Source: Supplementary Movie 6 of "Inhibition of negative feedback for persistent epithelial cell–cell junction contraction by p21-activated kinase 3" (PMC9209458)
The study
The authors film the A8a epithelium of living male Drosophila pupae while the genitalia rotate (about 24 to 36 h after puparium formation). Cells there exchange neighbours by remodeling their junctions. They test what Pak3 does by knocking it down with RNAi driven in the A8a cells by AbdB-Gal4.

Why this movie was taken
It is a magnified view of junctions in Pak3 RNAi cells, to be compared with a matching control movie. E-cadherin, a central adherens junction component, is tagged with GFP at its own gene (E-Cad::GFP knock-in). One panel, shown in inverted grey, so darker means more E-Cad::GFP. The cells also carry H2B::ECFP, a nuclear marker, which is not described as shown here. Frames are confocal maximum projections at the level of the adherens junctions (1 µm z step). The printed clock runs from 00:00 to 13:40 over 83 frames, which fits min:s and 10 s per frame. Scale bar 3 µm.

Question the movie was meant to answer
How is E-cadherin distributed at cell-cell junctions over time in cells lacking Pak3?

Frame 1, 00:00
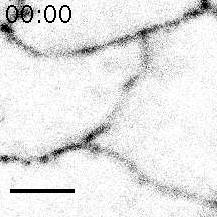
These are epithelial cells of the A8a ring, which exchange neighbours while the male genitalia rotate. A belt of adherens junctions joins them: E-cadherin on one cell binds E-cadherin on the next and, through catenins, couples to cortical actin. In other epithelia, myosin pulls on this belt to shorten some contacts while new ones grow, so E-cadherin must be delivered, clustered and removed without the cells losing adhesion. Pak3 is a kinase of the PAK family, which acts downstream of Rac and Cdc42 on actin. Its knockdown here tests whether it helps keep E-cadherin evenly distributed along the contacts.

At the start, the cells are still outlined by E-Cad::GFP, but the protein is unevenly spread. The contact linking the two three-cell vertices, roughly 5–6 µm long, bends and carries a dense stretch near one vertex, a separate short cluster farther along, and a stretch between them with very little E-cadherin. Neighbouring contacts also alternate between rich and poor segments. A sparse stretch need not mean the membranes have separated, since only E-cadherin is seen, and a junction dipping or tilting in depth could add to the blur. One frame cannot show whether these gaps are stable or transient, or, without the control, that Pak3 loss causes them.

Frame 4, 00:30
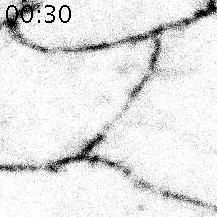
The linking contact keeps its uneven E-cadherin for the full 30 s, so the sparse middle stretch is not a momentary fluctuation. The contact also lengthens steadily, from about 5.8 to 6.7 µm, as its two vertices move apart and its bend eases. The dense stretch at one end stays about 1.4 µm long, so the extension seems to fall mainly elsewhere, including in the E-cadherin-poor part. Clustered E-cadherin anchored to actin is probably less free to spread, while the sparse membrane is stretched or extended faster than new E-cadherin fills it. A tilt of the tissue could also contribute to the length change.

Toward the other vertex, the E-cadherin segment and the formerly separate cluster now form a nearly continuous line. Because nearly all contacts sharpen and strengthen together, better focus probably explains much of this, rather than E-cadherin delivery. The middle stretch stays faint despite that improvement, which makes blur a less likely cause of the gap.

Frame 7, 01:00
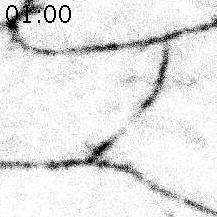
The linking contact has stopped lengthening: its two vertices stay about the same distance apart (6.5–6.7 µm), and it bows more into one neighbour. The earlier easing of the bend has therefore reversed. The contact meeting it at the E-cadherin-dense vertex also flattens, so that vertex is no longer drawn into a peak. Both fit a relative drop in tension along the linking contact, perhaps as local myosin activity changes, though cell pressure or tissue drift could contribute.

E-cadherin remains patchy but is rearranging. The kinked segment smooths into a continuous arc, while a weak spot appears where it meets the other vertex. The dense stretch gains a faint tail into the sparse middle, which narrows but does not fill. From 00:40 the dense stretch also sends a short E-cadherin-positive projection sideways into the adjoining cell, which persists to 01:00. It could be a small membrane fold or protrusion, or E-cadherin being internalised.

On a neighbouring contact, a dense segment moves roughly 0.7 µm farther from the vertex, and one break is bridged while another remains. The gaps are thus persistent but mobile, probably through flow or local stretching as well as exchange of E-cadherin.

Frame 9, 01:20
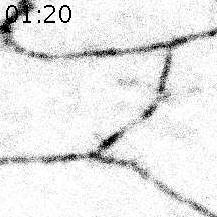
The repaired E-cadherin line breaks apart again within 10–20 s, so its recovery was only temporary. The continuous arc thins at its bend by 01:10, and by 01:20 it is a straight segment attached to one vertex and a separate cluster of about 1 µm. The junction bends sharply at this new weak point, where a faint tuft of E-cadherin bulges sideways toward one neighbour. That could be a small membrane fold, loosened junction or E-cadherin being internalised; one marker cannot tell.

The two vertices also draw closer, from about 6.6 to 6.1 µm, and the sparse middle shortens as the clusters on either side approach. The contact probably buckles where E-cadherin, and perhaps its actin support, is weakest, although a sideways actomyosin pull or tilt could contribute. The dense stretch stays compact but is now set apart from its vertex by a weaker spot. Clusters thus seem to move as units while the links between them form and fail.

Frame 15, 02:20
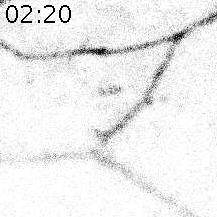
The linking contact straightens and its separate E-cadherin clusters merge into a nearly continuous line. The kink and its sideways spur persist through 01:40, then ease rapidly by 02:00; the vertices move back apart, from about 6.0 to 6.4 µm. Renewed tension along the contact, or a relaxed sideways pull, probably drew it taut, mostly by removing the bend. A small bump remains at the former kink, with a faint spot beside it. The side projection on the dense stretch also persists as that stretch fades. A separate patch of E-cadherin, about 1 µm long, stays inside the adjoining cell roughly 1.5 µm from the contact throughout; it may be a vesicle cluster or a patch of apical membrane, and internalisation from the contact is not shown.

The sparse middle fills even as overall signal falls, suggesting that E-cadherin spreads from the clusters, perhaps with new delivery, though blur may help smooth it. The gap is thus reversible, and clusters do not always move as intact units. A new weak spot opens between the former dense stretch and its vertex. Contacts around that vertex fade together, so tilt or defocus may explain part of this, whereas the dense cluster on the opposite neighbouring contact persists.

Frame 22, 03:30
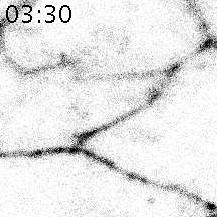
The linking contact reverses again: its vertices approach steadily, from about 6.4 to 5.8 µm, and it bows into one neighbour. The traced contact shortens nearly as much, from about 6.6 to 6.1 µm, so little of the lost distance is stored as bend. Contraction along the contact fits, although this need not last, and tilt may contribute. In A8a, contact length is known to fluctuate and to be inversely related to myosin II level (PMC4682055). The old kink and its spur smooth away by 02:40, yet one E-cadherin cluster persists along the contact, with sparser stretches reopening around it.

The biggest change is on the opposite neighbouring contact. Its dense E-cadherin bar, nearly 2 µm long, condenses to a spot of well under 1 µm by 02:40 as the contact is drawn together and folds into a step there. By 03:30 the two sides of the step are offset by nearly 1 µm and little E-cadherin joins them, but a weakened spot still marks the end of one side. Compression thus seems to concentrate E-cadherin before the fold weakens it. Buckling is not confined to E-cadherin-poor sites, and membrane separation is not shown.

The sudden strengthening around the lower vertex between 03:20 and 03:30 is mainly refocusing, not E-cadherin delivery, and the same shift blurs the fold.

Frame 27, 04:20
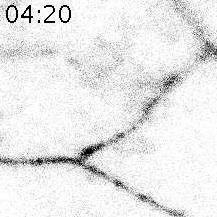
The linking contact stops shortening: its vertices hold about 5.7 µm apart while it bows slightly further into one neighbour. The earlier approach has not continued towards junction collapse. E-cadherin keeps reorganising anyway. Beside the lower vertex, a wedge with a small side projection becomes a compact cluster by 04:10–04:20, while the midway cluster draws out into a streak with thin links around it. Local actin flow probably gathers E-cadherin in one place and spreads it in another.

The contact leaving the lower vertex on the far side loses its wave and straightens, probably pulled taut. Its two E-cadherin clusters move roughly 0.4–0.5 µm farther from the vertex but stay about 1.3 µm apart, as if carried together while E-cadherin-poor membrane near the vertex extends.

The previously folded neighbouring contact fades to short, faint remnants. Contacts around the upper vertex blur too, so a dip out of focus probably contributes; E-cadherin loss there remains unproven.

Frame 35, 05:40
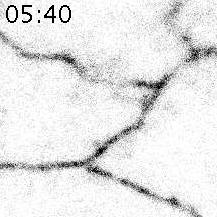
The linking contact shortens again, then partly recovers. Its vertices close from about 5.6 to 4.5 µm by 05:00, most quickly at first, then separate to about 5.0 µm by 05:40. As they approach, the smooth bow sharpens into a mid-contact kink that outlasts the partial re-extension. The traced contact also falls, from about 5.8 to 4.8 µm, then regrows to about 5.3 µm, so the kink stores only a small part of the lost distance. The contact seems to contract and lengthen again within 80 s, a reversible pulse rather than lasting junction shrinkage, though tilt may exaggerate it.

E-cadherin reorganises differently on either side of the kink: the compact cluster near the lower vertex draws out into a nearly continuous line, while the arm toward the upper vertex stays broader and more diffuse, perhaps from a tilted or ruffled junction.

The previously faded neighbouring contact reappears by 05:30–05:40, so its earlier fading was mostly loss of focus rather than lasting loss of E-cadherin. Dense E-cadherin again sits at its fold, so the cluster there probably survived or re-formed in place. Even with sharper focus, a sparse stretch of about 2 µm separates it from a dense segment at the upper vertex, so patchiness there persists.

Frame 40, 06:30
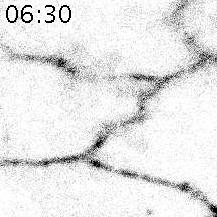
The linking contact folds more without gaining length. Its vertices move slightly apart, to about 5.2–5.3 µm around 06:10, then back to about 4.9 µm by 06:30, while the traced junction starts and ends near 5.2–5.3 µm and the single kink becomes a zigzag. The lower arm starts bowing by 06:00–06:10 and has a second bend, toward the opposite neighbour, by 06:20–06:30. Opposing pulls from the two cells, or compression from the approaching vertices, probably displace adjacent stretches of a contact that is not growing; tilt could hide small length changes.

E-cadherin's nearly continuous line on that arm breaks up as it folds. A compact cluster remains near the lower vertex, the new bend becomes diffuse, and a weak spot precedes the old kink. Continuity is again lost within about 30 s.

Beyond the lower vertex, the neighbouring contact stays taut, its far cluster moving about 0.5 µm away while the dense middle segment thins and splits. Beyond the upper vertex, by contrast, a sparse stretch fills as signal at the vertex weakens, consistent with E-cadherin redistribution, though focus may contribute.

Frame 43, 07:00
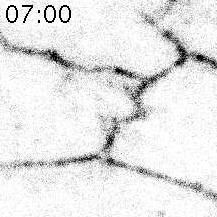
The linking contact shortens again, its vertices closing from about 4.9 to 3.9 µm. The cells on either side appear to shear past each other: the upper vertex and its dense segment move nearly 1 µm one way, while the lower vertex and clusters on both its neighbouring contacts move the other way. The linking contact therefore turns more upright. Tissue movement may bring the vertices together as much as myosin pulling along the contact, though tilt could contribute. The traced junction falls by about a fifth, from 5.2 to 4.2 µm, so most of the shortening is real loss of junction in this view. Its zigzag sharpens all the same, so some slack persists.

E-cadherin stays dense on the lower arm but spreads diffusely at the bends, with faint tufts at their outer edges, perhaps ruffles or loosened junction. It also thins at the lower vertex. The far cluster beyond that vertex dims together with its straightening contact but still stands out as clearly from it, so it has probably not dispersed. Strengthening near the upper vertex partly reflects sharper focus, but a weak spot remains beside the newly dense neighbouring vertex.

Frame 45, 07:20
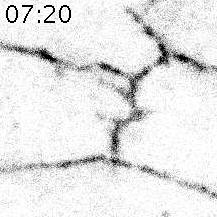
The cells on either side keep shearing past each other, and this rotates the linking contact more than it shortens it. The upper vertex moves about 0.4 µm one way and the lower vertex about 0.5 µm the other, carrying nearby clusters with them, so the contact stands almost upright. Yet its ends stay about 3.7–3.9 µm apart, their closest so far, and its traced length hardly changes. The zigzag's slack is still not being removed.

E-cadherin on the lower arm spreads into a more even segment as that arm straightens, while the link at the vertex stays thin. Beside the zigzag, a faint streak of about 1.5 µm becomes more distinct, running from the upper bend into the adjoining cell. The tuft at the lower bend now lies apart from the junction as the arm moves away. These are probably ruffles or folds of excess membrane, though internalised E-cadherin or a tilted junction could look similar.

The contact from the upper vertex to its dense neighbour shortens by about a fifth, and its weak spot persists. A small new gap opens beyond the lower vertex.

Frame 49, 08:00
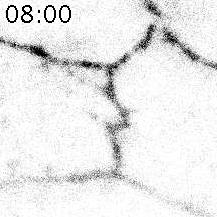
The linking contact re-extends, reversing its shortening: its vertices separate steadily from about 3.9 to 5.0 µm. Yet the zigzag persists while the traced junction also lengthens, by nearly a third. Pulling out slack therefore cannot explain the extension; junction is regained about as fast as it was lost, and opposing sideways pulls may hold the bends in place. Tilt could exaggerate the growth.

The upper vertex moves about 1 µm toward the neighbouring contact with the fold, which straightens and shortens by about 0.7 µm. This brings its two E-cadherin clusters closer together, probably as actomyosin pulls along it or the tissue moves.

On the vertex's other side, the contact to the formerly dense neighbouring vertex extends from about 2 to 3 µm. Its dense E-cadherin draws out along the contact, leaving all three contacts sparse where they meet, and the weak spot persists. E-cadherin probably redistributes more slowly than this vertex moves; in the fly germ band, vertex E-cadherin also gathers and disperses in cycles (PMC6037471). An open hole is not shown. The contacts beside the lower vertex fade together, probably from defocus.

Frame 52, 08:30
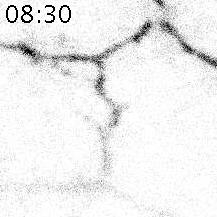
The linking contact keeps re-extending, its vertices separating from about 5.0 to 5.8 µm. The step at its lower bend opens into a diagonal by 08:20, but the traced junction also grows, by roughly 13%, nearly as much as the end-to-end distance. New junction length thus still accounts for most of the extension, with unfolding adding a little; tilt, or the dim lower vertex, could distort this.

E-cadherin does not even out along the lengthening contact. The cluster below the upper vertex loses its side tuft and becomes compact, leaving a thinner link to the vertex, and by 08:30 the opened step is weak. The outer bend keeps a short tuft pointing into the other cell. The lower arm fades together with both contacts at the lower vertex, so defocus probably explains much of that loss.

From the upper vertex toward its dense neighbour, the weak spot fills by 08:10–08:20 as the near-vertex cluster thins into a sparse line. The far segment stays dense with a sharp edge. Loosely held E-cadherin probably spreads along the contact while the anchored cluster stays put.

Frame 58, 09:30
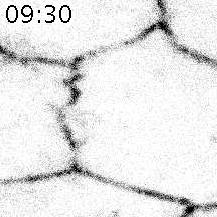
The linking contact shortens again, its vertices closing from about 5.8–6.0 to 4.8 µm, and nearly all the loss falls in its upper half. From 08:50, this half folds like an accordion, from about 2.9 to 1.9 µm end to end, while the lower arm stays straight at about 2.8 µm. Compression or uneven actomyosin pull probably acts on the upper half alone, so the contact does not behave as one mechanical unit. E-cadherin crowds into the folds and stays faint where the two halves meet, offset sideways, with a streak entering the adjoining cell; separation is not shown. On the lower arm, E-cadherin collects about 1 µm above the vertex, where from 08:50 a short spur points into the opposite cell and stays attached for the rest of the interval, so it is unlikely to be a passing vesicle.

Both vertices shift more than 1 µm away from the dense neighbouring vertex, which barely moves. The contact between them stretches from about 3 to 4.4 µm and its E-cadherin thins midway, while the neighbouring vertex becomes densely joined, partly as focus improves.

The lower contacts return abruptly at 08:50, confirming that their fading was defocus.

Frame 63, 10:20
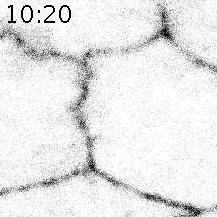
The linking contact regains E-cadherin continuity while its vertices stay roughly 4.7–5.0 µm apart, so filling a gap does not require the contact to shorten or extend much. By 09:40–09:50 E-cadherin bridges its two offset halves, which now meet at a sharp kink with a short spur into one cell; the spur on the lower arm still points into the other. Such quick return argues against the membranes having separated; more probably E-cadherin spreads back in from the dense folds, or the step levels into focus.

The accordion persists until about 10:10, then largely smooths by 10:20 as the upper half re-extends from about 1.9 to 2.2 µm, probably as compression eases. The weak link at the lower vertex also fills, yet the kink survives, consistent with a lasting sideways pull. Late defocus may exaggerate the evenness.

Beyond the upper vertex, slack or compression seems to shift outward: the previously straightened neighbouring contact sags and its E-cadherin becomes diffuse. The contact on the other side shortens by about 15% and bows, but remains sparse midway.

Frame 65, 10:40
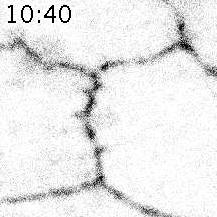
The linking contact's E-cadherin gathers again into separate clusters while its vertices stay about 5.0 µm apart, so continuity is lost without much change in length. The upper half refolds, shortening from about 2.3 to 1.9 µm, while the lower arm lengthens slightly. The two halves thus still behave as different mechanical units. Two short spurs point into opposite cells: the one at the kink sharpens, and the one on the lower arm, present since 08:50, now sits about 1.5 µm from the vertex. Opposing pulls probably hold small membrane folds at both places. Returning focus sharpens the clusters, so the evenness at 10:20 was probably partly defocus, as suspected.

The clearest change is beside the upper vertex. The contact to the dense neighbouring vertex stretches from about 3.7 to 4.0 µm as the cells drift together but that vertex moves farther. E-cadherin at its near end compacts into a cluster, beginning by 10:30, leaving a narrow E-cadherin-poor gap at the vertex by 10:40. Pulling probably separates anchored clusters at a weak link, though the membranes may remain joined.

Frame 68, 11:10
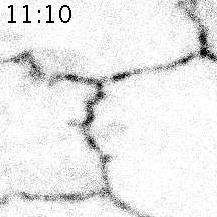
The contact from the upper vertex to its dense neighbour keeps stretching, from about 4.0 to 4.9 µm, and straightens as that neighbouring vertex moves away faster than the rest of the tissue. The E-cadherin cluster near its inner end travels outward intact, so the poor gap at the upper vertex widens to about 0.5 µm. E-cadherin also thins midway while dense segments persist towards both ends. Extension thus again falls mainly on poorly filled membrane. Faint signal still bridges the gap, so adhesion is probably not lost there.

On the upper vertex's other side, the contact barely changes length but folds more steeply, and its E-cadherin splits into a diffuse step and a dense segment. Stretched and buckled contacts therefore both end up patchy.

The linking contact's ends stay about 5.0 µm apart while its kink deepens from roughly 0.5 to 0.8 µm, with a longer, fainter spur at its tip. A sideways actomyosin pull from the adjoining cell fits this better than slack from approaching vertices. The linking contact's E-cadherin clusters persist, as does the spur on its lower arm, although the lower vertex weakens.

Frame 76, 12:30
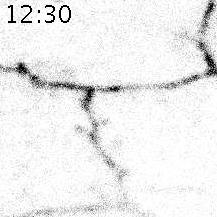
The linking contact first lengthens, then straightens. Its vertices separate from about 5.0 to 5.8–5.9 µm by 12:00, and the traced junction grows by roughly 15% while the kink keeps its depth of about 0.8 µm, so this phase adds length rather than releasing folds. From 12:00 to 12:30 the ends draw back slightly, to about 5.5 µm, the traced length falls and the kink flattens to about 0.3 µm. The lower vertex is dim at the edge of view, so exact lengths are uncertain. E-cadherin does not even out. The folds under the upper vertex gather into one dense stub, whereas the cluster at the kink tightens by 11:50–12:00 and is largely gone by 12:20, probably dispersed as the bend opens. Fading toward the lower vertex involves all its contacts, so defocus contributes. The spur at the kink persists over 80 s and a second one faces it by 12:30, suggesting membrane folds held by opposing cells rather than passing vesicles.

The contact to the dense neighbouring vertex stretches further, to about 5.8 µm, and thins midway. Yet its gap at the upper vertex refills while the nearby cluster stays about 1 µm away, supporting the view that adhesion was not lost. On the other side, the folded contact's step eases and its E-cadherin becomes continuous, partly through sharper focus.

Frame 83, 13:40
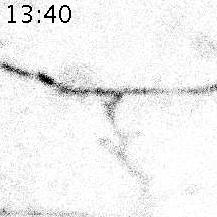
The linking contact makes one last reversible pulse. Its vertices close from about 5.5 to 5.0 µm by 13:00, while the traced junction changes little, so it mostly buckles rather than losing membrane. They then separate again to roughly 5.5 µm by 13:30, although defocus blurs the lower vertex. The dense stub under the upper vertex bends into a hook, then weakens and spreads by 13:30. The adjoining contact stays sharp there, favouring dispersal over focus loss alone. The E-cadherin spur into one cell persists and lines up with the lower arm, whereas the opposite one thins to an isolated spot. This fits a membrane fold for the first; internalisation is possible for the second.

On the contact toward the dense neighbouring vertex, stretching stops by 12:50, after which that vertex leaves the view, and the inner cluster spreads into the sparse stretch. The opposite cluster stays compact even as its step straightens.

Throughout this movie, E-cadherin in Pak3 RNAi cells forms shifting clusters, gaps and side extensions without proven separation. Contact bending and side extensions also occur in the matching control movie, so they cannot by themselves be put down to Pak3 loss.

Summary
The A8a cells adhere through E-cadherin belts coupled to actin, and these belts must stay joined while actomyosin pulls and tissue movement reshape contacts. Here, the contact linking two three-cell vertices repeatedly shortened and re-extended: about 5.9 µm end to end at 00:00, 6.7 µm at 00:30, 4.5 µm at 05:00, 3.7 µm at 07:10, 5.8 µm at 08:30, 4.7 µm at 09:50, 5.8 µm at 12:00 and 5.0 µm at 13:00. It never collapsed, so no neighbour exchange was completed. Usually the traced junction shortened and regrew nearly as much as its ends moved, so most of each pulse was change in junction length in this view, not stored slack; tilt could exaggerate it. Folding added to this, most clearly in the zigzag from 06:30 and the accordion in the upper half around 08:50–10:10. In A8a, contact length is known to fluctuate and to be inversely related to myosin II level (PMC4682055).

On the linking contact, E-cadherin gathered, spread and regathered within tens of seconds. Gaps opened (01:20) and refilled (02:20, 09:50). Some clusters on neighbouring contacts lasted much longer: one beyond the lower vertex for more than two minutes (about 05:10–07:50), and one at a fold from 05:20 to beyond 08:00. Side projections recurred from 00:40 onward. Probably, uneven cortical pulling and weak links in junctional actin produce both folds and patches, but neither actin nor myosin was seen here. Focus drift repeatedly weakened signal, with abrupt refocusing at 03:30 and 08:50.

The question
In these Pak3 RNAi cells, E-cadherin is discontinuous and changes over time: dense clusters of about 1–1.5 µm alternate with sparse stretches, and some signal extends sideways from the contacts. Patchiness recurs throughout, but individual gaps and clusters move, merge or disappear at different rates. The 00:00, 01:20, 07:00, 11:10 and 13:40 frames show this best; 02:20 and 10:20 show temporary continuity, partly through blur.

In the matching control movie, two contacts are more even: intensity along them varies by about 24% of its mean, against 30–33% on three of the four contacts measured here and 25% on the fourth. The control contacts also fold, thin locally and send out a side spur for over a minute (03:30–04:50). The difference is therefore one of degree, between single movies with different focus and brightness. It fits a role for Pak3 in keeping E-cadherin continuous but does not prove one, and E-cadherin alone cannot show whether membranes separate.

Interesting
First, the two halves of the linking contact behave as separate mechanical units: at 08:50–09:30 the upper half folds while the lower stays straight. Junctional actomyosin may be locally broken. I am fairly sure of the folding, but not its cause; image actin and myosin with E-cadherin, and cut each half by laser to compare recoil.

Second, spurs extend from the contact into adjoining cells and outlast many E-cadherin rearrangements: one on the dense stretch from 00:40 to beyond 02:00, one on the lower arm from 08:50 to at least 11:10, and one at the kink from about 09:50 to the end, though blurred at 10:20. They could be membrane folds held by sideways pulling, actin-driven protrusions, or E-cadherin being internalised. I moderately favour folds or protrusions. The companion Lifeact movie of Pak3 RNAi cells shows thick local actin accumulations reaching beyond the cell outlines, coarser than in its control, though not in these same contacts. Two-colour imaging of actin and E-cadherin, an endosome marker and thinner z-sections would distinguish them.

Third, the contact to the dense neighbouring vertex stretches from about 3.7 to 5.8 µm between 10:20 and 12:30 and thins midway, then partly refills once stretching stops. E-cadherin supply or sliding may lag behind extension; in fly amnioserosa, E-cadherin stays continuous along elongating contacts even when less is added, apparently through lateral movement (PMC3817131). My confidence is moderate, given focus changes; photobleach sparse and dense stretches, and compare control cells at matched extension rates.

